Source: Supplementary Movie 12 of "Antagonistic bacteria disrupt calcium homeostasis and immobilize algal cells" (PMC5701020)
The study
The authors grow the single-celled green alga Chlamydomonas reinhardtii with the bacterium Pseudomonas protegens and ask how the bacterium and the substances it secretes, among them the cyclic lipopeptide orfamide A, act on algal cells. They also test orfamide A on several other flagellate algae.

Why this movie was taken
It is the "before treatment" recording for one of those other algae, Pedinomonas minor (strain SAG 1965-3, class Pedinophyceae), a green alga more distantly related to C. reinhardtii. No orfamide A has been added yet; a separate movie was taken after adding it. About 18 µl of culture (3 × 10^6 cells per ml) was placed as a drop on a diagnostic glass slide. The strain is non-axenic, so other microbes may be present in the culture. Single-panel bright-field microscopy in grey tones; no fluorescent marker or stain. Cells at different depths in the drop may be out of focus. Scale bar 100 µm. No clock is printed and the frame interval is not stated; the file has 255 frames.

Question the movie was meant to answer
What is the motility of P. minor cells in the drop before any treatment?

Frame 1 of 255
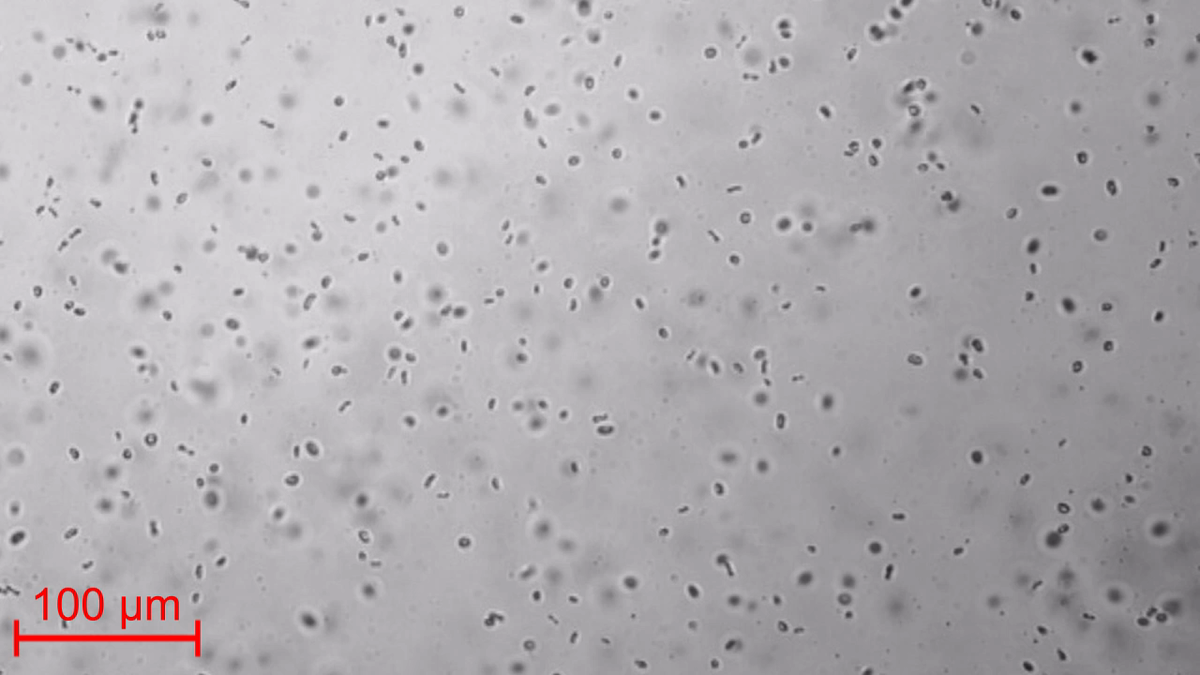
Pedinomonas minor is a wall-less green alga only a few micrometres long. Each cell normally carries one flagellum and a single chloroplast, which fuels it by photosynthesis. In flagellate algae, dynein motors slide the axoneme's microtubules to bend the flagellum, and the beat drives the cell through water where viscosity dominates, so a cell stops almost at once if beating stops. Work on C. reinhardtii links orfamide A to a rise in cytosolic calcium and loss of flagella. This recording provides the untreated swimming baseline for asking whether a distant relative is also affected.

The population is dispersed through the drop, mostly as single cells with some close pairs and small groups, and blurred cells above or below the focal plane show that it occupies the depth of the liquid. Intact-looking bodies range from round or oval to narrow and rod-like. This probably reflects flattened cells seen face-on or edge-on, although some of the narrowest or paired forms could be dividing cells or other microbes in this non-axenic culture. The flagella are too thin to resolve here, so their presence must be inferred from movement. One still frame cannot separate swimming cells from resting ones; displacement in different directions by neighbouring cells would indicate active swimming rather than shared flow.

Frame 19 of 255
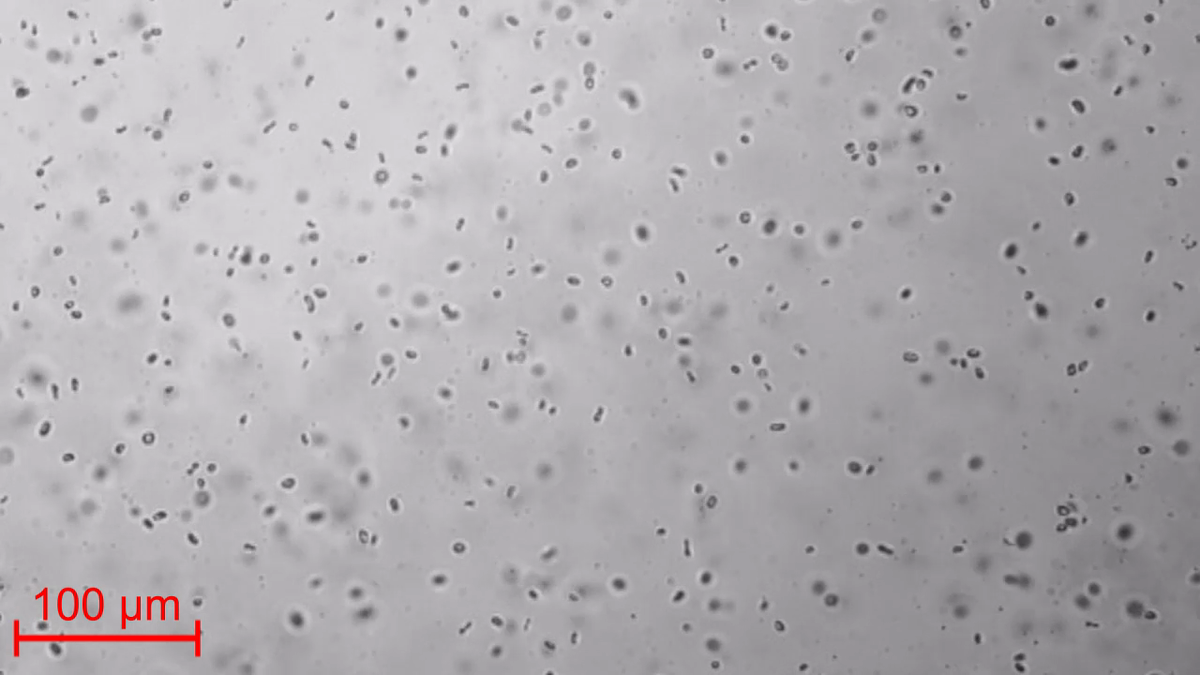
Many untreated cells are swimming while others stay put. Some fifty bodies all over the field travel more than 40 µm, in different directions, whereas about a third of those that can be followed shift by less than 3 µm. In the lower right part of the field, one dark cell turns and then runs on a curved path covering roughly 70 µm, many times its own length. That sustained travel fits a beating flagellum, although the flagellum itself is not resolved.

Some swimmers loop instead of travelling. Toward the upper right, a narrow body about 6 µm long circles steadily on a path about 17 µm across, completing nearly five turns and keeping its long axis along the path. A broader, pale-centred cell just above it also winds through tight loops. In bacteria, swimming close to glass bends paths into circles, so a nearby wall is a likely cause here too. The narrow circler could be an alga seen edge-on or a bacterium.

A slower movement is probably passive: blurred cells on the right side shift the same way by about 15 to 27 µm, and those on the left by only 5 to 12 µm, as expected if the liquid is flowing unevenly. The cells that stay put may be resting on or stuck to the glass, or have idle or missing flagella. The baseline is therefore mixed.

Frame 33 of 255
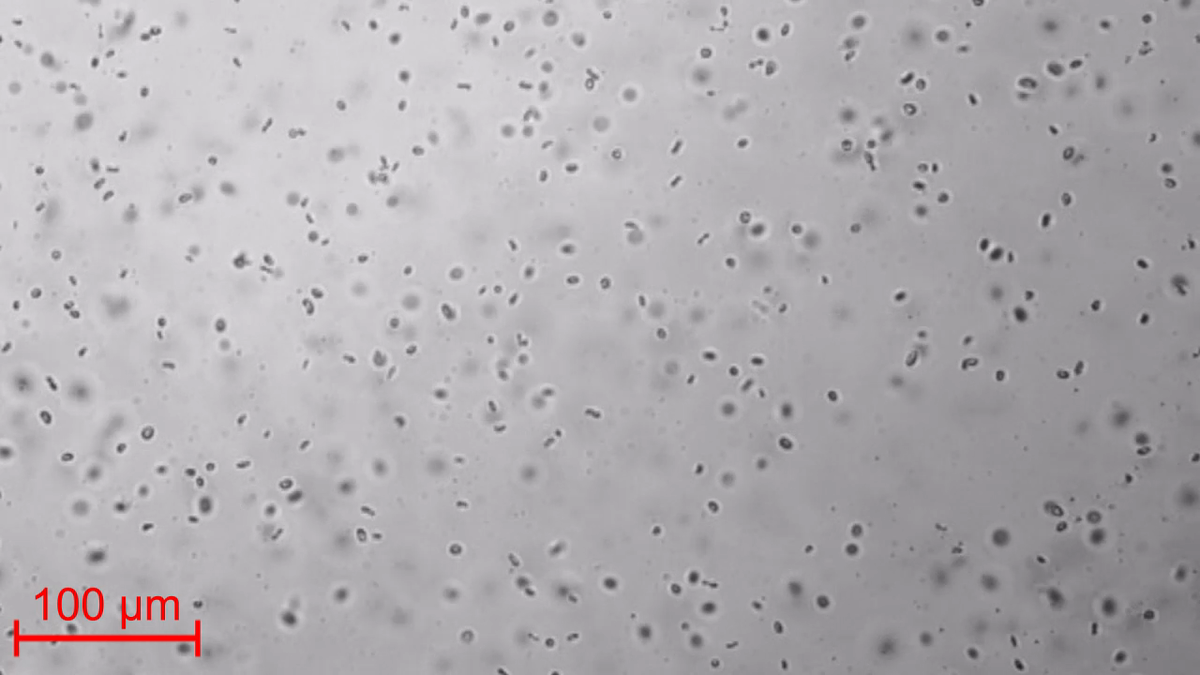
Active swimming is now clearer, because one cell travels against the local flow. In the lower right part of the field, a small narrow cell leaves a close neighbour and covers about 85 µm along a nearly straight path, with fairly even progress. Several blurred cells there drift together the opposite way sideways, by only about 10 to 25 µm. A steadily beating flagellum best explains that run, since flow alone would carry it with the drift. The small body could belong to a motile bacterium, so its identity remains provisional.

Its former neighbour advances less, on a wavering path, and another cell moves about 20 µm from a small cluster before turning partly back. Swimming therefore differs between cells in direction and persistence.

Several focused cells hold position, and a few of them pivot in place. This could mean that a beating flagellum is turning a cell stuck to the glass, though nearby flow could also do it. Lack of travel thus does not prove an inactive flagellum.

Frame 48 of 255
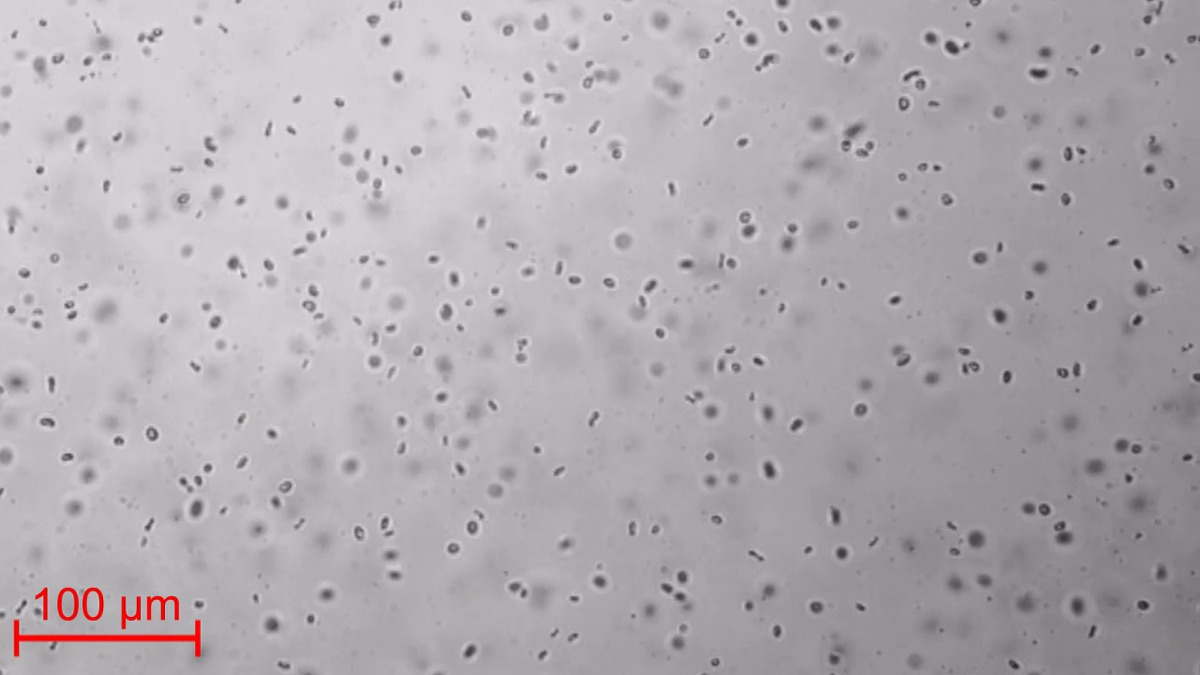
Some untreated cells now show three-dimensional swimming, and the round, alga-sized swimmers make bacteria a less likely explanation for motility here. Right of centre, one blurred round cell travels about 55 µm between frames 41 and 48 and becomes a sharply outlined body, so it has changed depth as well as position. Near the lower right, another round cell leaves a close neighbour and moves about 30 µm across the drift, while nearby blurred cells shift sideways by about the same distance. Flagellar propulsion best explains both routes, although flow could add to them.

Swimming is also intermittent. A small cell runs toward a focused pair, slows, and lingers beside it, while another keeps a steadier course away. The slowing could reflect a weaker beat, drag near the glass, or a brief contact.

Several focused cells still hold position. Because swimmers enter and leave focus, a cell that disappears from view has not necessarily stopped or been lost.

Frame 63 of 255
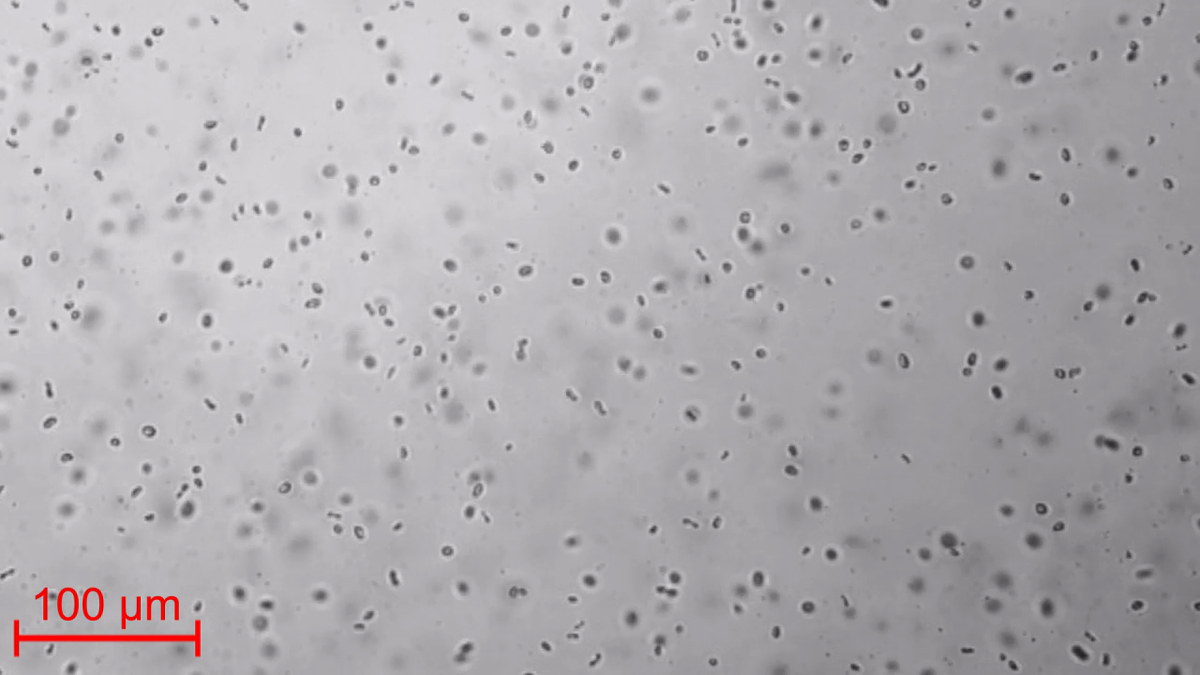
Two alga-sized cells keep swimming steadily on diverging routes, showing that some untreated *P. minor* sustain propulsion well beyond a brief run. Right of centre, one leaves a small group of focused cells and covers roughly 80 µm on a gently bending path, passing close beneath a stationary pair. The other arrives at the group as a blurred cell, comes into focus as it passes, and departs at a different angle, covering about 100 µm in all. Fairly even progress suggests regular flagellar beating, and both cells advance against the sideways drift of nearby blurred cells (about 10 to 15 µm).

Neither swimmer stops at the cells it passes, so proximity alone does not halt swimming here. A third cell crosses the drift for about 50 µm.

Another cell to their left turns and changes focus while shifting only with the drift; this could be passive tumbling or weak beating. The baseline thus still mixes persistent swimmers with cells that drift or stay put.

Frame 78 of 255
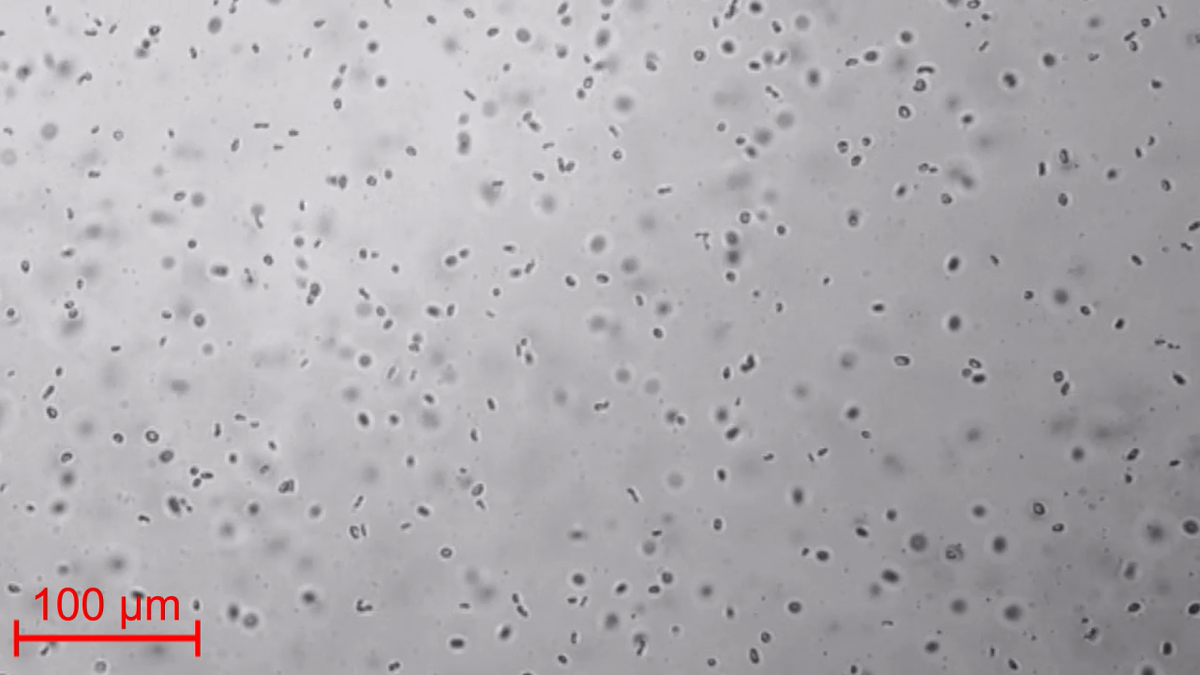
Untreated cells keep swimming, and two neighbours near the same stationary pair, right of centre, behave very differently. One passes close beside the pair and continues for about 85 µm on a nearly straight path with even progress, which fits sustained flagellar beating. It travels with the sideways drift but covers four to six times the distance of nearby blurred cells. The other moves only about 12 µm, closes on the pair and stays beside it; weak beating, drift or brief adhesion could explain this. Farther right, a dark round cell crosses the drift for about 85 µm by frame 73, the clearer case of self-propulsion.

Toward the upper right, the narrow circling body is still looping at the same spot, about four more turns on a path about 17 µm across, with its long axis swinging round to follow the path. It beats and travels continuously yet gains no distance, so net displacement alone would count it as a resting cell. Its unbroken circling suggests steady propulsion that is held close to the glass; it could be an edge-on alga or a bacterium.

Other cells that hold position turn in place, such as an elongated cell that swings from upright to sideways. They are probably loosely tethered, turned by flow or a beating flagellum. The mixed baseline persists.

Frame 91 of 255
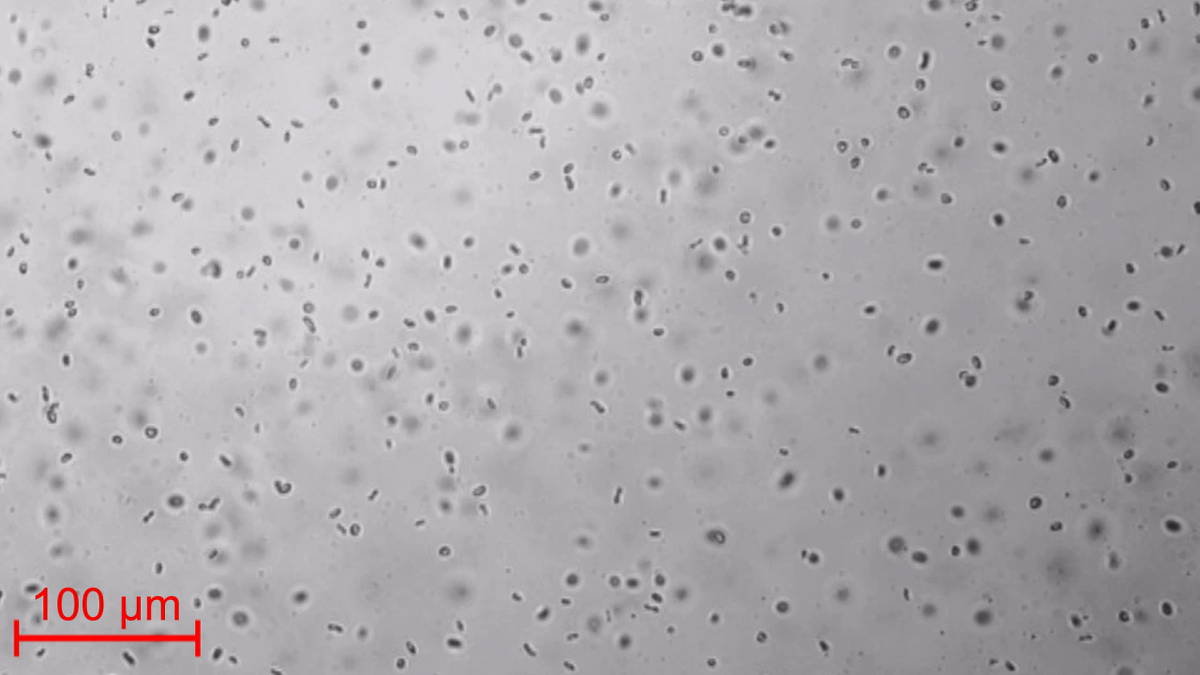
Untreated *P. minor* cells are still propelling themselves along persistent, nearly straight routes. In the left half of the field, one cell covers nearly 120 µm across the whole interval with only gentle bending. Nearby, a second, oval cell covers about 85 µm between frames 85 and 91 at an even pace and skims past a resting rounded cell. Its outline narrows and becomes bean-shaped as it sharpens into focus. This could be a flattened, curved body coming into the focal plane or tilting; rolling about the swimming axis is possible but is not shown, because by frame 91 it overlaps a blurred neighbour that makes it look broader. Neither the close pass nor the resting neighbour stops it, as seen earlier.

A smaller body nearby travels more slowly, about 60 µm on a bending route, and could be alga or bacterium.

Beside that route, a narrow, possibly dividing cell swings through several orientations without leaving its place, while the rounded cell just below it barely moves. Uniform flow would not turn one neighbour so selectively, so tethering with a beating flagellum is plausible, though a passing swimmer could also have nudged it. Elsewhere, sideways drift continues, and the baseline remains mixed.

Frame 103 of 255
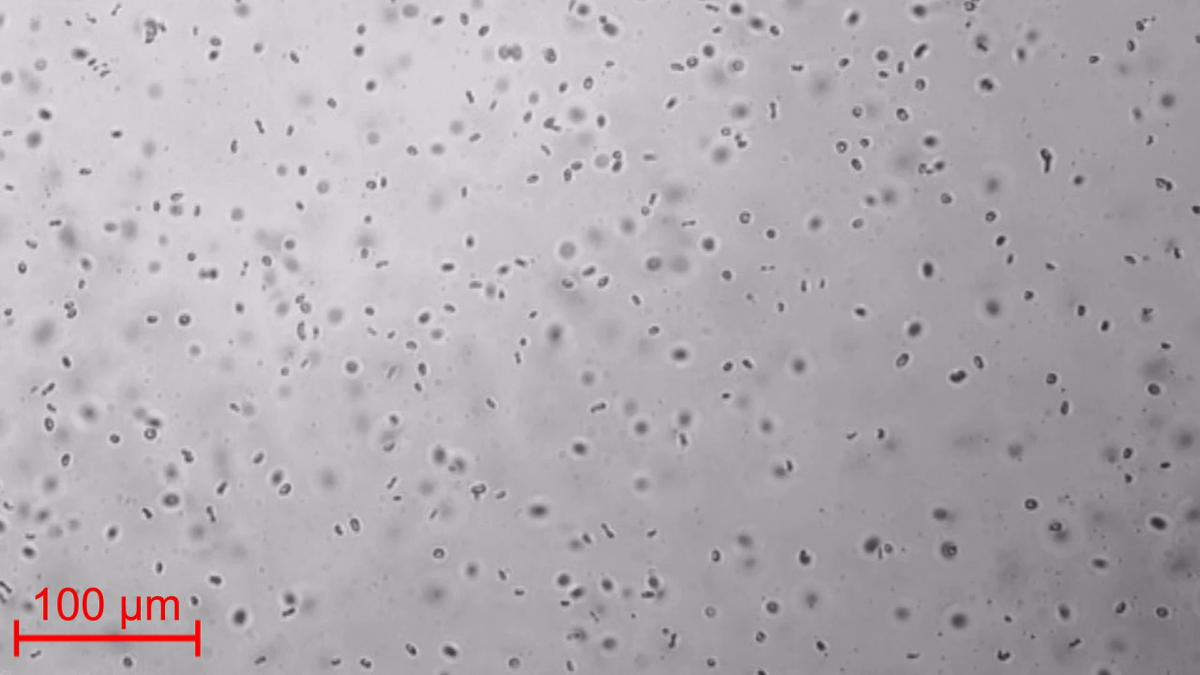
Propulsion remains strong without treatment, and two neighbouring swimmers moving in largely opposed directions make that clear. In the upper left part of the field, one cell moves away from a resting pair and covers about 125 µm along an almost straight path. Its roughly even progress fits a regularly beating flagellum that keeps a stable heading. Nearby blurred cells shift only about 5 to 10 µm, so flow contributes little. A second dark cell passes it going roughly the other way and covers about 55 µm. It then appears to slow beside another resting pair, perhaps through a weaker beat, drag near the glass, or movement in depth.

The bean-shaped swimmer that had skimmed past the resting cell keeps going against the drift, about 95 µm farther by frame 97, before it becomes hard to separate from its neighbours. It has then run about 180 µm without a pause and has kept its narrow outline, so a steady beat is carrying it with no clear sign of rolling.

Close to the opposed pair, a narrow two-lobed body turns progressively in one sense while staying in place. The turn begins before another body reaches it, so a collision alone is not the cause. Torque from a tethered, beating flagellum is plausible, though the body could be a dividing alga or a bacterial pair. Many other cells still hold position.

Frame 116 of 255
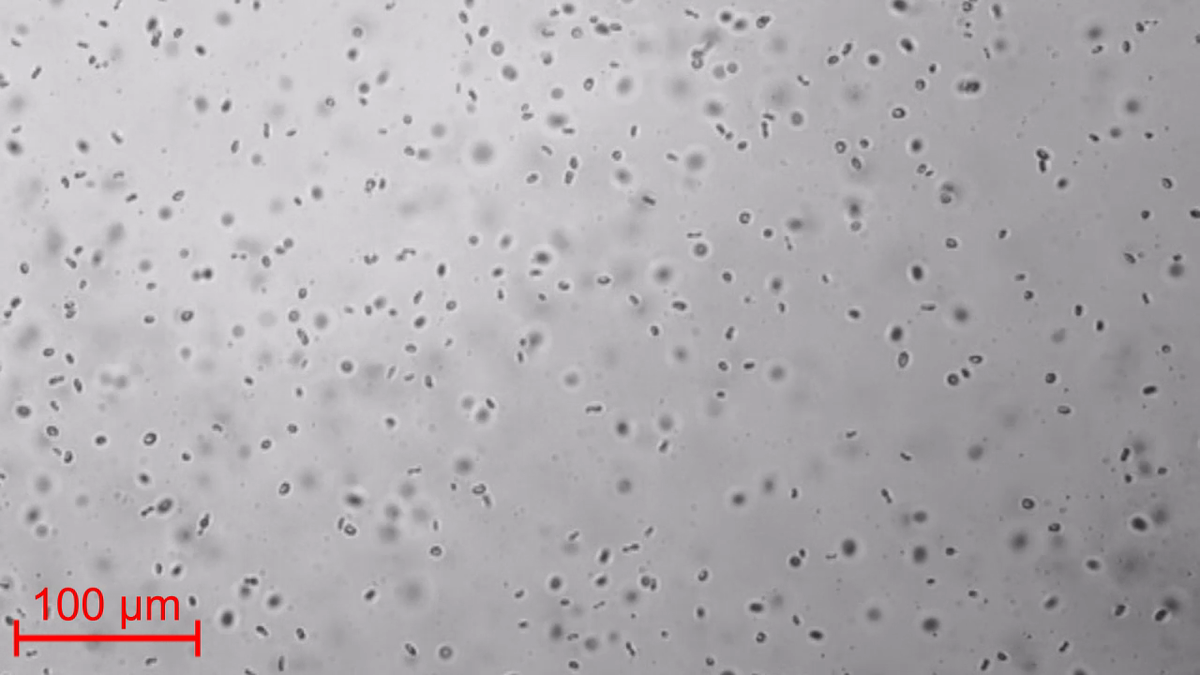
Untreated cells still swim, and one changes heading sharply without losing propulsion. At the centre of the field, a blurred cell moves toward a resting oval cell, passes over or beside it around frame 107, then comes into focus and curves away in a new direction. Its path totals about 40 µm but ends only about 25 µm from the start. The final leg runs against the drift, which carries nearby blurred cells about 10 µm, so flow alone cannot explain the turn. A change in flagellar beat could steer it, as could drag near the glass or contact with the resting cell, which stays put.

Left of centre, a smaller body crosses the drift for nearly 30 µm by frame 109, with even progress past another stationary cell. Its later path is unclear among neighbours.

A two-lobed body below the centre swings back and forth rather than turning one way. That suggests loose attachment with variable torque, though its identity remains uncertain. The mixed baseline persists.

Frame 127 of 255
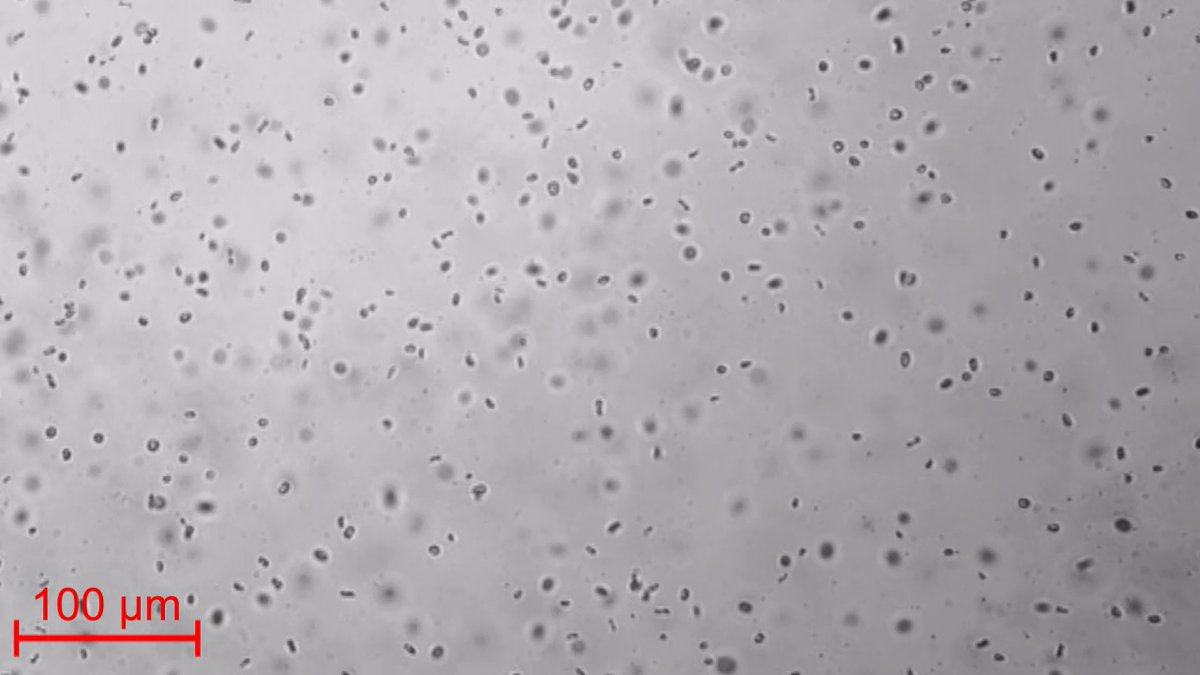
Untreated *P. minor* continue to swim, and neighbours again take opposing routes. In the upper left part of the field, one dark cell curves away from its starting neighbours and covers about 45 µm. Its pace is fairly steady, with a modest rise in the last few frames, and its body becomes elongated along the new course. A stronger beat or a changed beat angle could produce the rise, although passing near the glass or moving in depth would also alter its apparent speed.

A second cell to its left travels about 35 µm the same way from frame 120 onward, while a third close by moves steadily in roughly the opposite direction for about 20 µm. Nearby blurred cells shift sideways by only about 5 µm, so a shared current cannot explain all three routes.

The oval cell beside the first route and a three-lobed cluster farther left hold position. The cluster could be adhering cells or division products. The mixed baseline persists.

